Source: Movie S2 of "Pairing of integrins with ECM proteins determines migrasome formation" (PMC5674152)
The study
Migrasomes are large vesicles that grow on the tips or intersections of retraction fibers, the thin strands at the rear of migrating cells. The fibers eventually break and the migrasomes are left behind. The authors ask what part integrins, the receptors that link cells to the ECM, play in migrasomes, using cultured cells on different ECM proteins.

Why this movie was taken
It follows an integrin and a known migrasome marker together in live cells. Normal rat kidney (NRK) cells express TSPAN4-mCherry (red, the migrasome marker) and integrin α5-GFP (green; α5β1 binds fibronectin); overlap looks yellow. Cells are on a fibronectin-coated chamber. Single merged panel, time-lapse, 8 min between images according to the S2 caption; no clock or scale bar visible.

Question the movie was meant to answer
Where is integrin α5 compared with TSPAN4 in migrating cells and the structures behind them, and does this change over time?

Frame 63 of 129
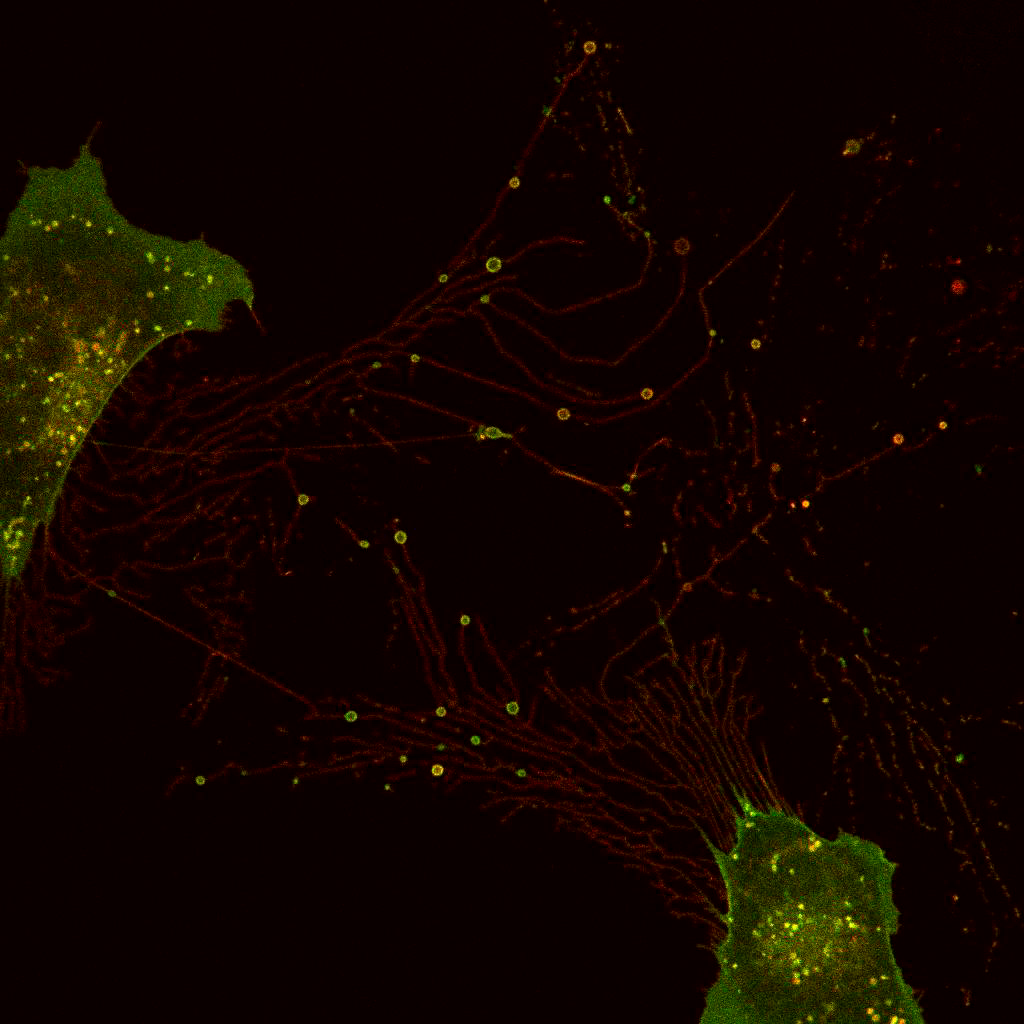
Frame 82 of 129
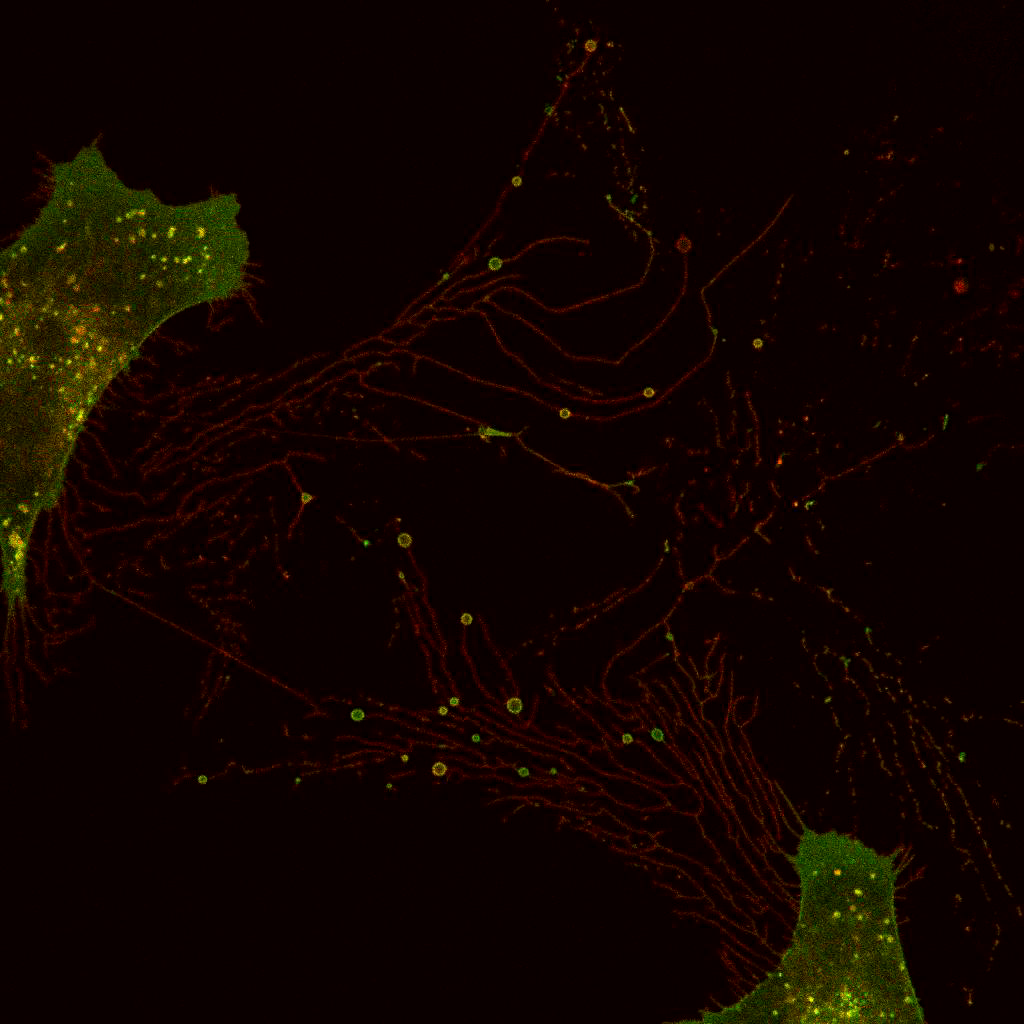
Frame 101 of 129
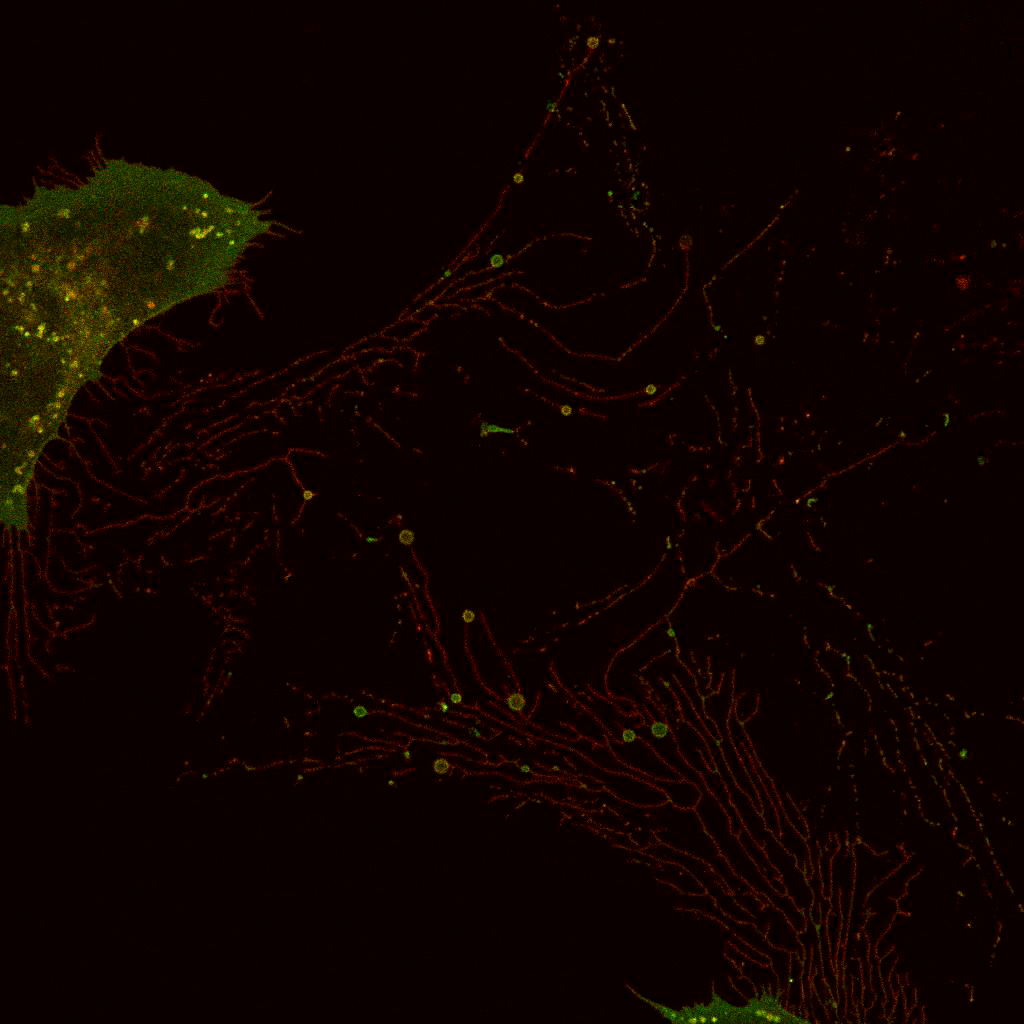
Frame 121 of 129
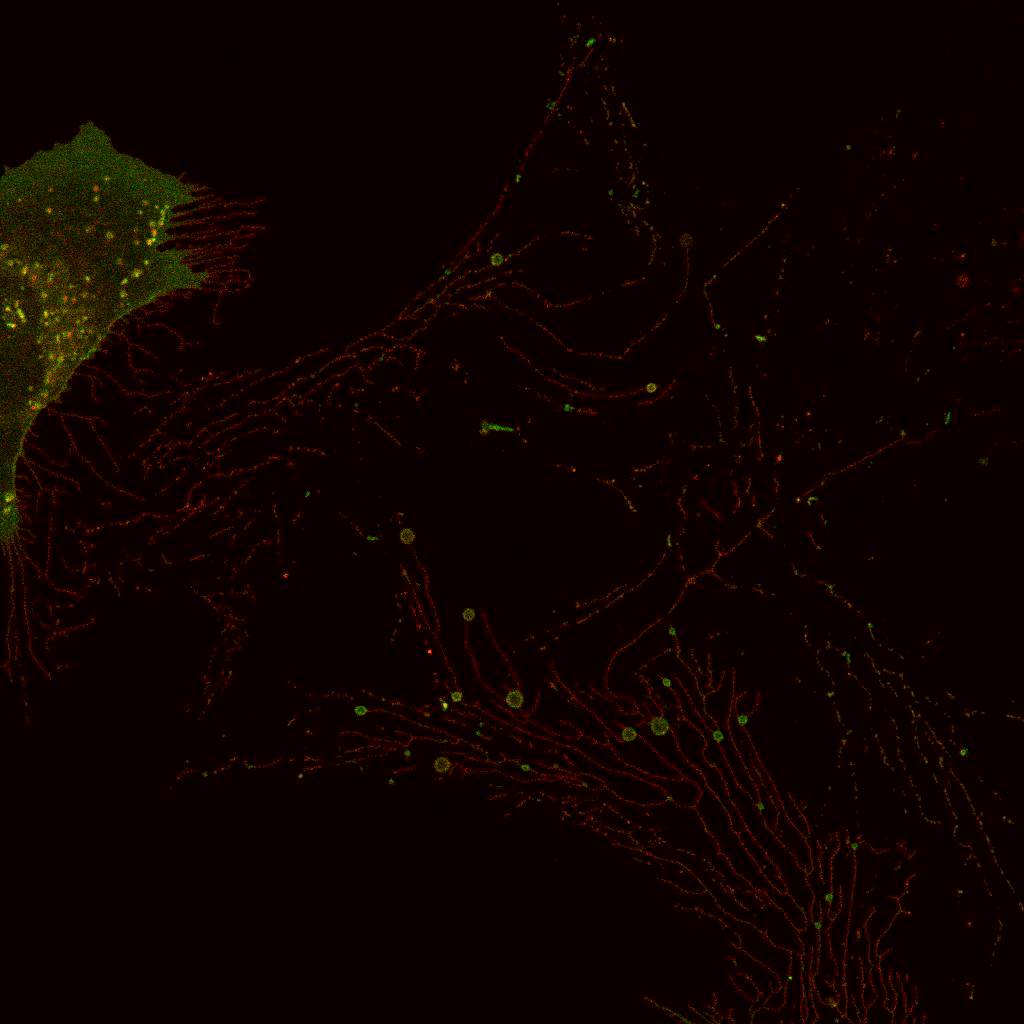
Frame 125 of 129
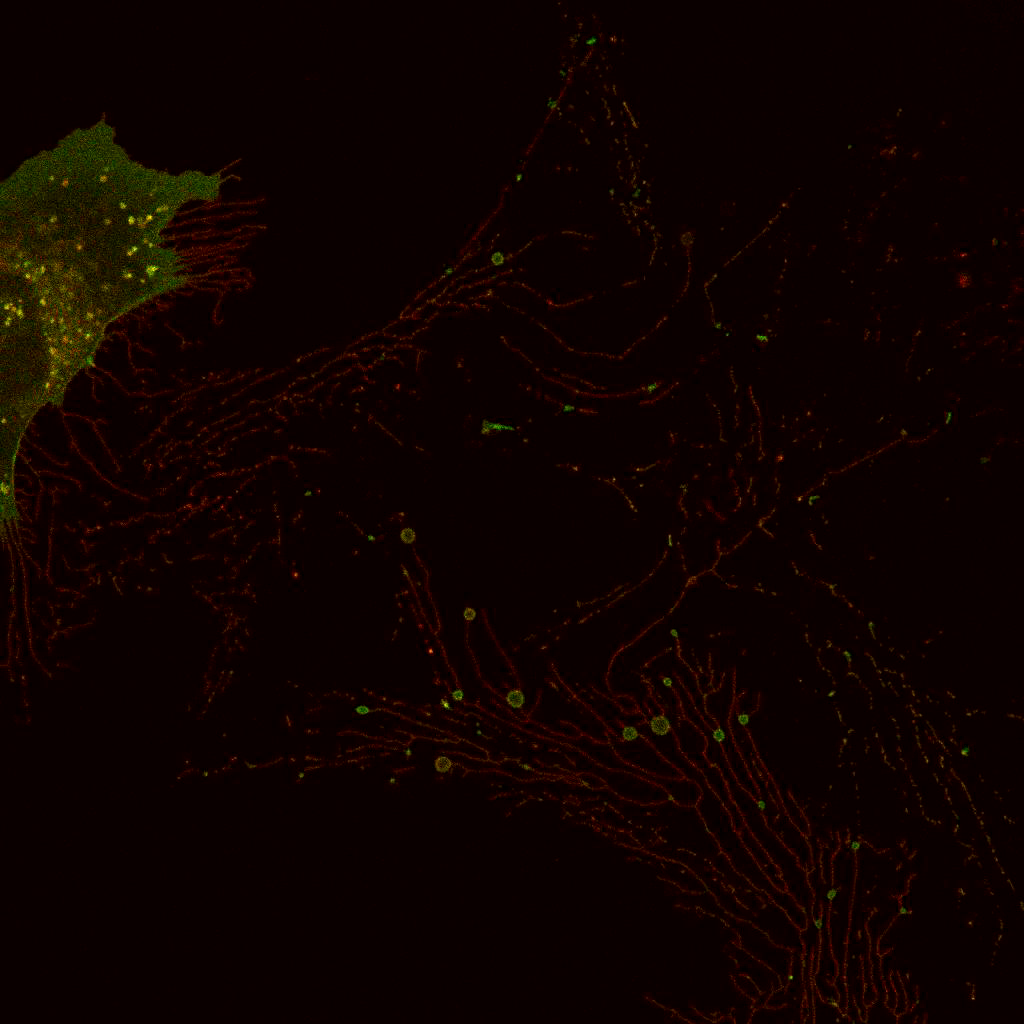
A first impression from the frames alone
Collapsing migrasomes lose TSPAN4 and leave integrin α5 at the same spot. Vesicles with both markers shrink in place, often within one sampling step, to a small or flattened α5-rich patch. One body at the end of an old-network fiber was TSPAN4-weighted for most of the movie and looks α5-rich after collapse, so the balance inverts. In that body this is more than an α5-rich vesicle getting smaller. Fibronectin-bound α5 may hold the basal membrane while the free dome, with most TSPAN4, is lost. If so, cells would leave integrin footprints on the matrix after the vesicle is gone, and static images could mistake remnants for precursors.

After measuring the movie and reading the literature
Some collapsing migrasomes leave an integrin footprint
In 5 of 16 migrasome endings found in one movie, the vesicle collapsed or shrank, losing more of its TSPAN4 signal than of its integrin α5 signal and leaving an α5-weighted patch at nearly the same spot, while in the other 11 both faded together, the balance shifted little, or α5 was lost.

The tests that would establish a mechanism (depth imaging through collapse, membrane and lumen markers, swapped fluorophores, a matrix control) cannot be run on this movie, and the paper's other movie has no integrin channel. The claim kept is therefore narrow: in 5 of 16 migrasome endings found here, TSPAN4 is lost more than integrin α5, leaving an α5-weighted patch at nearly the same place.

Three cases are strong. At the upper cell's fiber tip, TSPAN4 falls to 28% between two successive images while α5 keeps 82%. On the curved fiber the values are 30% and 66%, and at the end of the old-network fiber 25% and 72%. The last was TSPAN4-weighted for 17 images and α5-weighted for the ten that follow, so it is more than an α5-rich vesicle shrinking. Two further bodies shift less. Across 537 steps of non-collapsing bodies the balance hardly moved, and the strong events lie far outside that spread. In the longest case the patch then fades no faster than intact vesicles.

Eleven endings speak against generality. Seven lose both markers in rough proportion or shift little, one of them beside an inverting body in the same interval. Four lose α5 as much or more, some while melting back into their fiber. The 16 were chosen by eye from tracks, so the fraction is a count and not a rate.

The likeliest cause for the five is loss of the free dome with retention of a bound base. The paper places α5 at the bottom and TSPAN4 on top, with active β1 present. Yet its TIRF panels also show TSPAN4 near the glass, so a base with little TSPAN4 is not guaranteed. Selective dimming of mCherry at rupture remains possible, although integrated green never rose. Uniform dimming with clipped green pushes the ratio the wrong way; compaction could overstate α5 retention somewhat, which matters for the two weaker cases.

The source paper follows birth and growth and does not describe what remains. The nearest paper opened reports that fibroblast migrasomes vanish while β5-integrin-anchored tubules persist. New here is the α5-weighted residue at the migrasome site itself, in a minority of endings. Since α5-positive, TSPAN4-poor spots are used to define formation sites, some such spots in fixed images may be sites of ended migrasomes.

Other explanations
1. Reporter effect on rupture (about 25%): pH change, loss of mCherry, or relief of energy transfer dims TSPAN4-mCherry without the protein leaving. For: abrupt change; peak green rises in two bodies (87 to 130, 106 to 151). Against: integrated green never rises in the measured collapses (at most 0.94), and other collapses lose both equally. Not excluded.
2. TSPAN4-bearing part floats off or leaves the plane (about 15%). For: single plane. Against: neighbouring fibers and vesicles stay sharp. Detachment would still leave an α5 footprint; pure defocus would not be a loss.
3. Bleaching, clipping, compression (about 5%). Both channels dim and green is zero in all of a sampled empty area. Simulated uniform dimming with hidden clipping lowers green more than red, the wrong direction. Compaction could work the other way: by my estimate a 10-unit hidden offset over the tip vesicle's 114 px could inflate α5 retention by about 15-20%, too little for 0.28 against 0.82, but enough to matter for the two weaker cases.
4. An already α5-rich vesicle merely shrinking: excluded only for the old-network body, TSPAN4-weighted before (0.54) and α5-weighted after (1.56).

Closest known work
Nearest: PMC10431708 (opened, passages). Same: fibroblast migrasomes quickly disappear while integrin-anchored membrane remains. Differs: tubular tracks with β5 integrin, β1 not accumulated, no residue at the migrasome site. Left as new: an α5-weighted residue at the site of some collapsed migrasomes, followed live with TSPAN4.
PMC5674152 (source, opened): same cells and markers, polarity that would predict a residue; follows growth, not ending.
PMC11473597, PMC9023195 (opened, passages): migrasomes rupture or leak; no marker-specific remnant in those passages.
PMC10397319 (opened, passages): α5 recruited to formation sites before tetraspanin.
PMC9950420 (opened, passages): swellings shrink back, less stable without TSPAN4; relevant to the endings that melt into a fiber; no α5 followed in those passages.
PMC12528690 (opened, passages): substrate-bound footprints of apoptotic cells, with integrins; different origin.
PMC11081009 (opened, passages): migrasomes proposed to degrade; no remnant in those passages.
Older reports of integrin left by migrating cells are known to me from memory but were not retrieved.

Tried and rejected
Rejected as sole cause of the strong cases: repeated frames, drift, bleaching, uniform clipping, and loss of focus of the field. Rejected as a general rule: 11 of 16 endings speak against it. An elongated green plaque at (506,431) also loses TSPAN4 faster than α5 (5812 to 1114 against 7549 to 3466), but gradually, so bleaching is not separated and it is not counted. The automatic step search also picked up fibers and debris, hence the hand-picked count. The second movie cannot test α5. Frame range corrected: the old-network event is frames 77-82, and tip and curved fiber are 116-121.

